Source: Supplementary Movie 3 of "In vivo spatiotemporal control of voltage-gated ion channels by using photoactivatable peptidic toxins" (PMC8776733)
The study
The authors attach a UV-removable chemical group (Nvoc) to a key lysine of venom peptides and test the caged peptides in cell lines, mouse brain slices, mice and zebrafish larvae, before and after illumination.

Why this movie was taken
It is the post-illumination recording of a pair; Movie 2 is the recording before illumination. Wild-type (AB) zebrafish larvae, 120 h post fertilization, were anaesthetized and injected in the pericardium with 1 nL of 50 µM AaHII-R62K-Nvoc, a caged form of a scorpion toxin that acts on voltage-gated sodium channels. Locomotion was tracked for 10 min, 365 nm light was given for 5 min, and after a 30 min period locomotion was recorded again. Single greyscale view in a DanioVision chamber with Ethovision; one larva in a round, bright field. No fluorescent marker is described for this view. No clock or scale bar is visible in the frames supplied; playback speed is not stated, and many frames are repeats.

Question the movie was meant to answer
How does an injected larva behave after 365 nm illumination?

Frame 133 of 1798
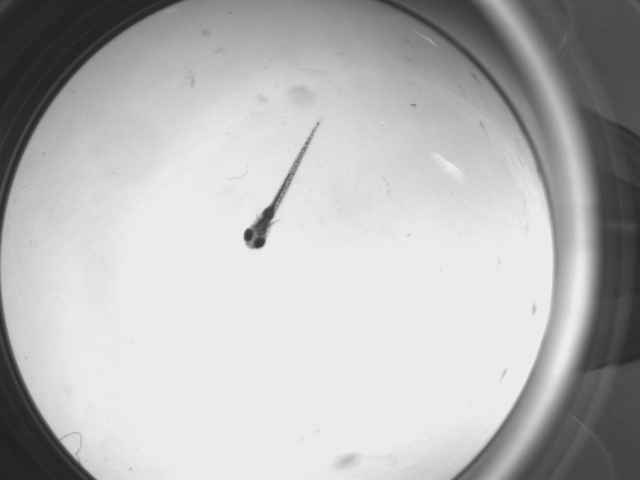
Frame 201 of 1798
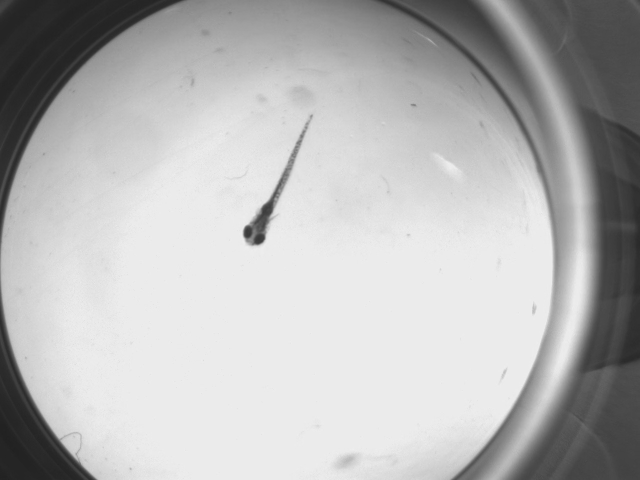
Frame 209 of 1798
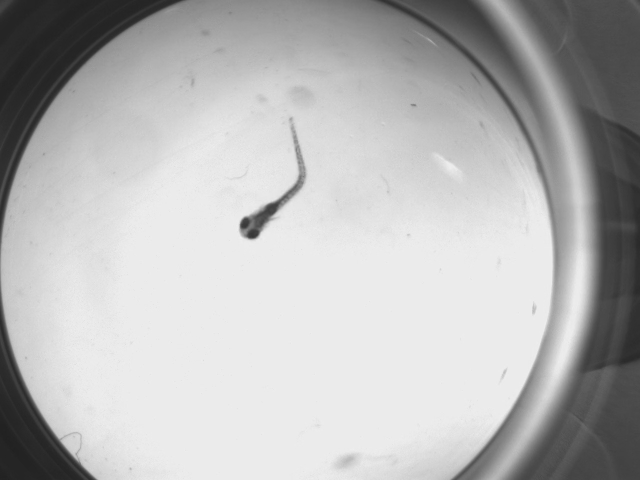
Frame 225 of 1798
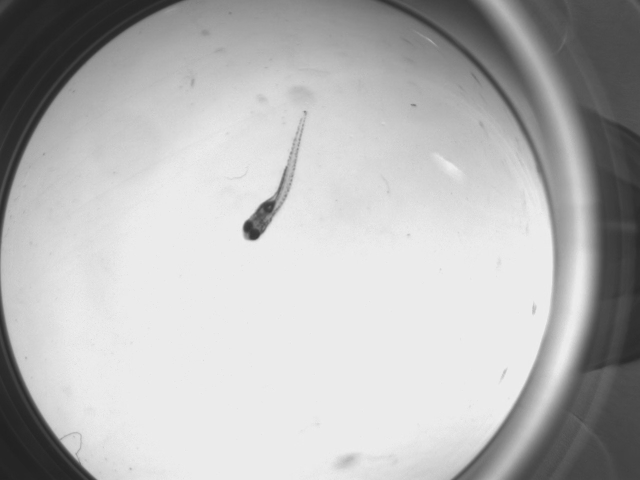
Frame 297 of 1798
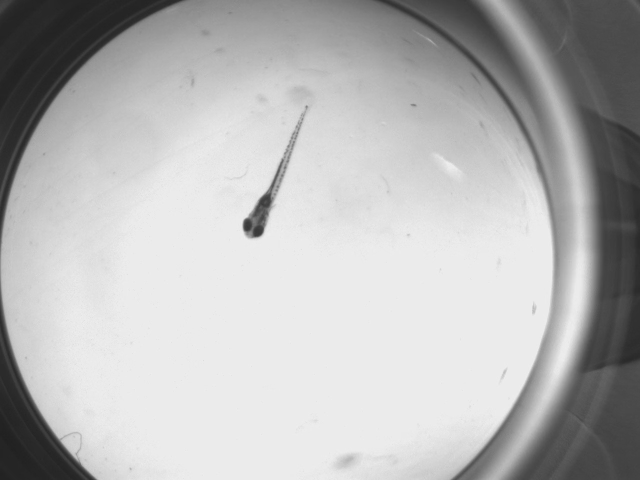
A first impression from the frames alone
Trunk motor output persists only as isolated one-sided twitches, never as left-right alternation. Seen: about a dozen brief bends of roughly 3-15 degrees and one of about 80 degrees. Each relaxes without an opposite stroke or forward travel, and no swim bout occurs in nearly 1800 frames. Known: swim bouts need alternating spinal output, and AaHII slows sodium-channel inactivation. Inference: the muscle and motor axons work, but the alternating pattern is lost or cannot be sustained. Two mechanisms fit: stray peripheral discharge of motor axons, or central bouts that abort after the first half-cycle. The background does not say whether partial, twitching output is expected rather than hyperexcitable convulsion or plain paralysis. According to the notes, no similar flicks occurred during a long rest in the pre-light Movie 2.

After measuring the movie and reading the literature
Fish larva called paralysed still twitches without swimming
After light releases the scorpion toxin, one filmed fish larva that no longer swims still makes about 15 brief, mostly one-sided body bends that move it nowhere, unlike the fast left-right tail beats filmed before the light.

A 5-day zebrafish larva normally swims in short bouts of fast left-right tail beats. This movie shows what remains in one larva after light frees AaHII, a toxin that slows sodium-channel inactivation.

First, the limits. There is one animal, no vehicle-plus-light video, no nerve recording, and only every third frame. The cause of the twitches is therefore untested.

The observation itself holds. The body midline shows 11 bends above five times the noise and four fainter ones; 14 of 15 are about 3-12 degrees and one is about 75-80. In 12 of 14 events profiled, trunk and tail turn in opposite directions, as muscle contraction would give and drift would not. None moves the larva forward; its net displacement is a mainly tail-first drift. Eleven of 15 bends go to one side. 'Never alternating' is too strong: one twitch has a faint opposite rebound, and one pair of opposite bends lies 18 frames apart. There is no sustained alternation.

Movie 2, before light, is the contrast. Even its weak free-swimming bouts move the head about 5-9 pixels, and several single images show a forked tail because both strokes fall within one exposure. In Movie 3, 15 of 15 twitch peaks show one tail outline, so fast bilateral beating is unlikely.

A check went against my first reading. I had called the twitches slow. Ten of 15 stay above half height for only one or two images, similar to weak Movie 2 bouts. Only the large bend and the one near frame 1456 are clearly prolonged. I drop slowness as a general feature, and the case for a spasm-like mechanism weakens.

The large bend is a single event: its sharpest point moves from mid-tail headward, then the body rolls. A struggle half-cycle, a contracture and the order of relaxation all remain possible.

The best account is incomplete paralysis: muscle still receives some activation, but the next half-cycle does not follow. This is inference from the toxin's known action and from spastic paralysis by another sodium-channel activator. Illuminated vehicle larvae still travel, which argues against light alone stopping the swimming, but not against light causing twitches.

The paper reports paralysis in 6 of 6 larvae and plots distance only; text, Supplementary Fig. 9, and searches of the Reporting Summary and Peer Review File gave no description of twitching. What is left as new is modest: in one larva, 'paralysis' means loss of swimming with residual twitches. Filming illuminated vehicle larvae at high speed is the first needed test.

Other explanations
1. Stray discharge of motor axons (about 20%). For: isolated, irregular, biased to one side. Against: tail bends as one piece, needing many segments together. Untested.
2. Generic weakness or a dying animal giving weak central commands, including one half-cycle of a struggle (about 18%). For: small amplitude; the one large bend moves headward. Against: an 80-degree bend shows strength remains (1 event). Untested.
3. UV, anaesthetic, injection injury or habituation (about 8%). Against: Movie 2 larva swims after injection; vehicle plus light falls only to about 0.64 (p=0.055), caged toxin to near 0. Whether illuminated vehicle larvae twitch is unknown.
4. Real alternating bouts hidden by sampling (about 4%). For: 10 of 15 twitches last only 1-2 images at half height, and 2 deflections have an opposite partner. Against: no travel, 15 of 15 single outlines.
5. Flow artefact (under 1%) for the 12 of 14 counter-rotating events; possible for frames 10 and 1330. The drift between events is passive.

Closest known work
Nearest opened: PMC8776733 (source; same experiment, reports lost distance and paralysis). New beyond it: description of residual twitches in 1 larva.
PMC5086663 (opened, passages): a sodium-channel activator from a snake inhibits inactivation and gives contractions, fasciculations and spastic paralysis, compared there with cone snail and scorpion toxins. Same idea of excitatory paralysis; differs in toxin, chick muscle and no swimming pattern.
PMC12604801 (opened, passages): adult zebrafish fast-muscle Ca signals are TTX-insensitive; bears on why muscle may still contract, no scorpion toxin seen.
PMC12567654 (opened; no match for twitch, spasm, rigid, excitatory, delta): cone snail toxin paralysis by larval zebrafish swimming; similar readout.
Ten searches found no bend-pattern account for AaHII or another alpha-toxin in larval zebrafish; the index covers open PMC titles and abstracts only.

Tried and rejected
'All twitches are abnormally slow': rejected, 10 of 15 are 1-2 images wide at half height. Fin posture as linked output: a fixed fibre overlaps one fin and the fin measure did not resolve it. Duplicate-frame periodicity: none found. Whole-image difference: contaminated by keyframes about every 250 frames. Automated tail angle in free-swimming Movie 2: wrapped or failed, so only head steps and images are used. Movie 2 tracking fails when the larva leaves view. Frames between kept ones: not available.

